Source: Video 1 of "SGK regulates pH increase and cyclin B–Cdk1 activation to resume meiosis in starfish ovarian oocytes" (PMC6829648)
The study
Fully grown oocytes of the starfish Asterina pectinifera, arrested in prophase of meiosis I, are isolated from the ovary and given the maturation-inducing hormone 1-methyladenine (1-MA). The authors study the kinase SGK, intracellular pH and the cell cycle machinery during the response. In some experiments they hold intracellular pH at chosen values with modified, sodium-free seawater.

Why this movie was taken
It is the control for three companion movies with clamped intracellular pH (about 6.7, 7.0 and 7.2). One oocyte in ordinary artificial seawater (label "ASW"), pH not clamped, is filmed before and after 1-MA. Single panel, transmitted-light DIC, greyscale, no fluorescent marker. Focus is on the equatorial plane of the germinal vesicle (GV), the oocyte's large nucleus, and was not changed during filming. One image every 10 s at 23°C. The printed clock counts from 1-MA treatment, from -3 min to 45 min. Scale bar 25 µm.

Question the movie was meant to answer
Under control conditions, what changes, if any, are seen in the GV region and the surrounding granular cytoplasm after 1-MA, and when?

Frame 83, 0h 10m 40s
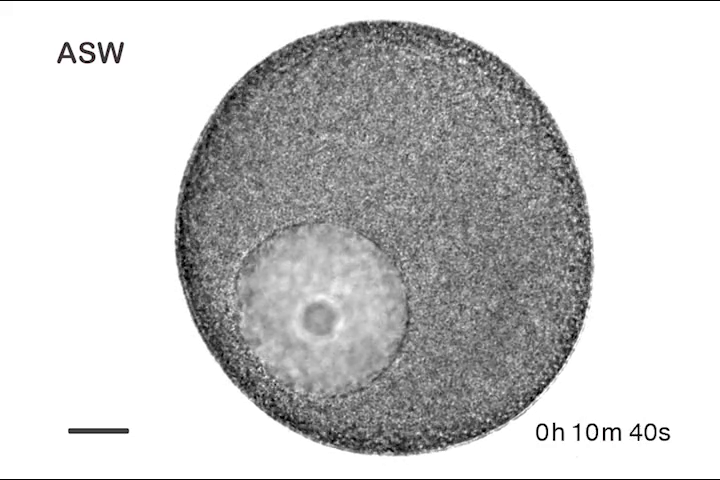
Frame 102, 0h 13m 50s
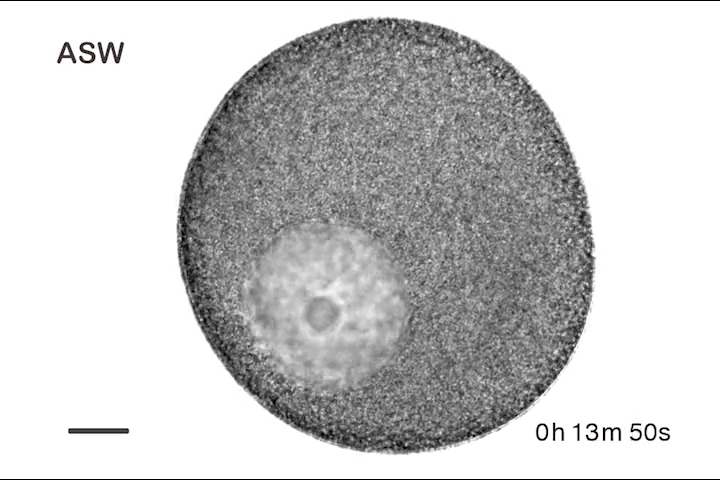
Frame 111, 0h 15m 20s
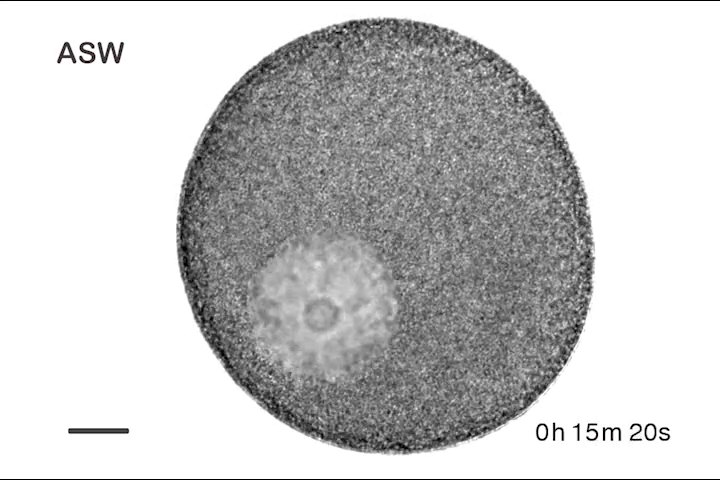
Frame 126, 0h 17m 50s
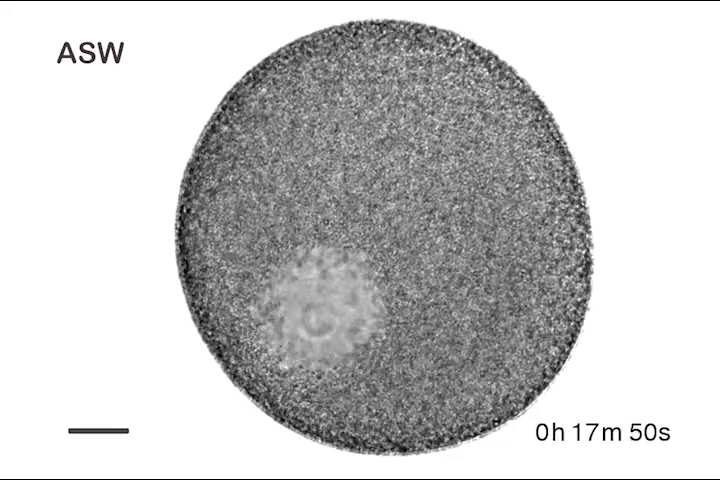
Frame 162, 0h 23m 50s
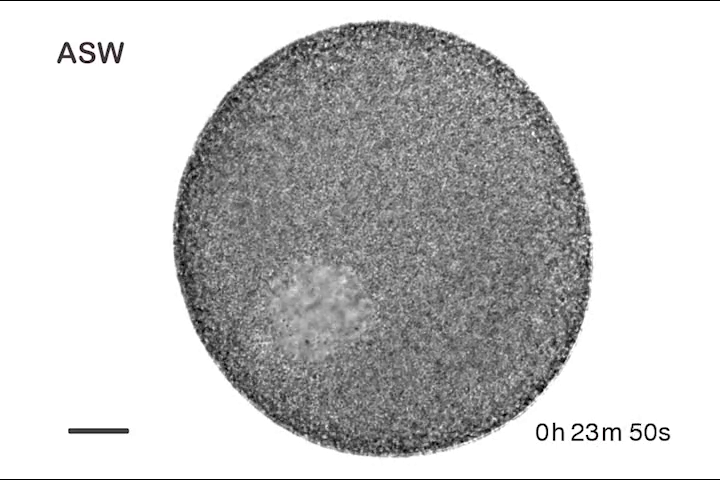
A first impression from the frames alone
Nucleolus hollows to a ring before vanishing, with its width kept. After the envelope line is lost the nucleolar interior pales while a darker rim persists as a faint ring at 17 min 50 s, and the body does not shrink much. Simple dissolution from the surface should shrink a dense droplet from outside in. Fading inside first at constant width suggests that core material leaves through a more stable shell, or that core and rim components respond differently to cytoplasmic factors or Cdk1. In DIC, an equalising refractive index could also leave an edge fringe looking like a ring.

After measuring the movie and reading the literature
Starfish egg nucleolus pales centre-first after nuclear breakdown
In three of three starfish eggs filmed without refocusing, the dark round nucleolus lost contrast in its middle before its edge once the nuclear envelope broke down, leaving a faint ring for minutes, but the images cannot tell real hollowing from refraction by a body that is evenly losing density.

The test that would decide between hollowing and optics, a z-stack or quantitative phase at the ring stage, does not exist in this paper and could not be run. What follows is contrast, not mass.

The nucleolus of a fully grown starfish oocyte is a dense sphere about 14 µm across. In the control movie its centre loses contrast before its edge once the envelope fails. Core contrast is at a quarter by 15:30 and a tenth by 15:50; the rim is at half at 16:30 and a quarter at 18:30. The radius stays at 16-17 pixels. The ring exceeds the same fit placed elsewhere in the remnant, and at its clearest is present all the way round. Corrections: the rim fades too, ends as an arc, and is within noise by about frame 132.

The order holds in 3 of 3 oocytes filmed without refocusing: core versus rim at a quarter in frames 112 v 130, 110 v 138 and 116 v 170. A ring appears in the fourth as well, but that movie was refocused, so order is not testable. Constant width holds in only 1 of these 3; in the other two the ring then shrinks by about a third.

Several results speak against reading this as hollowing. An unstimulated oocyte in Fig. S3, envelope intact, already has a ring-like nucleolus. In the pHi 6.7 movie one refocus makes the ring crisp within 10 s and the next removes it, and a pale centre is visible before the outline is lost. Early decay matches a uniformly thinning body whose core is dark by scatter and whose rim is dark by refraction. At pHi 7.0 the core never fully reached the surround's brightness. My simulation leans to a shell only when out of focus; at the stated focus it cannot separate shell from solid, and it is brightfield, not DIC.

In favour: later the core is lower than the uniform model expects, the core becomes slightly brighter than its surround at pHi 7.2 and 6.7, and off-centre bright spots appear inside the body.

I put true centre-first loss at about 40%. Cdk1, pH and nucleolar components are untested.

The paper does not discuss the nucleolus; Fig. S3 shows ring-like nucleoli at breakdown, unremarked, in two clamped panels, not clearly in its control panel at page scale. The nearest paper opened, PMC8370769, says nothing on nucleolar disassembly. What may be new is only the order of contrast loss; the search was limited to open-access papers.

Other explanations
(1) Uniform index equalisation plus refraction or focus, about 55%. For: Fig. S3 ring with envelope intact; V2 refocus between frames 142 and 143 turns an indistinct dark body with pale centre into a crisp annulus within 10 s and the refocus at 163 removes it; V2's pale centre appears at frames 124-141 with the GV outline still visible; early square-law fit; in a brightfield simulation a homogeneous sphere 6 µm out of focus has rim darker than core (ratio 0.37-0.40), and with scatter added the core/rim ratio falls from 1.0 to 0.7 as density falls. Against: it did not bring the core to zero with a clear dark rim at that focus, as in V1 and V4; a shell did. But at the stated focus (GV equator) the simulated sphere and shell are nearly alike (core about 0, rim 0.01), so the simulation does not discriminate, and it is not DIC. (2) Nucleolus leaving focus as sole cause, about 3%: edge does not broaden to frame 128 in V1, same order in V3, V4; cannot be excluded without z. (3) Granules above or below: real veil (surround 210 to about 170) but should dim core and rim alike. (4) Noise, tracking, one-sided DIC shadow: excluded. (5) Surface dissolution alone, about 2%: width constant in V1; late shrinkage in V3, V4 shows edge loss follows.

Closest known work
Nearest opened: PMC8370769 (keyword only), sea star oocyte phosphoproteomics; same cell type and stage, but its only nucleolar hit is INCENP in nucleolar structures at meiotic exit. PMC7072822, PMC6080919, PMC7028370 (starfish maturation, chromosome capture, envelope rupture; keyword only): no mention of nucleolus. Abstract only, not opened: PMC3347620, nucleolus and pre-rRNA in mouse fibroblast mitosis (same: disassembly at division; differs: somatic, FISH); PMC10956046, NPM1 rings after ZNF692 loss (same: ring; differs: not dissolution); PMC12594852 and PMC13001306, hollow condensates (in vitro or simulated); PMC8082495, PMC4927960, mammalian oocyte nucleolus-like bodies (structure, not this sequence). Left as new: only the core-before-rim order of contrast loss in starfish, 3 of 3 oocytes. That nucleoli disappear at meiotic breakdown is established knowledge. Eight searches of open-access titles and abstracts; older microscopy papers not covered.

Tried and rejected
Noise and tracking bias (same fit off nucleolus about 0). One-sided DIC shading (sector test). Splice or focus jump in V1 during the event: only jump is frames 20-22, around hormone addition. V2 as clean replicate: rejected, refocused and drifting. Simulation of sphere v shell: not decisive; no difference at the stated focus, brightfield, free parameters. First script failed; main scale bar missed twice then measured. Tracker started off target in V3/V4 at frame 60, locked by 68; baselines use 76-96.

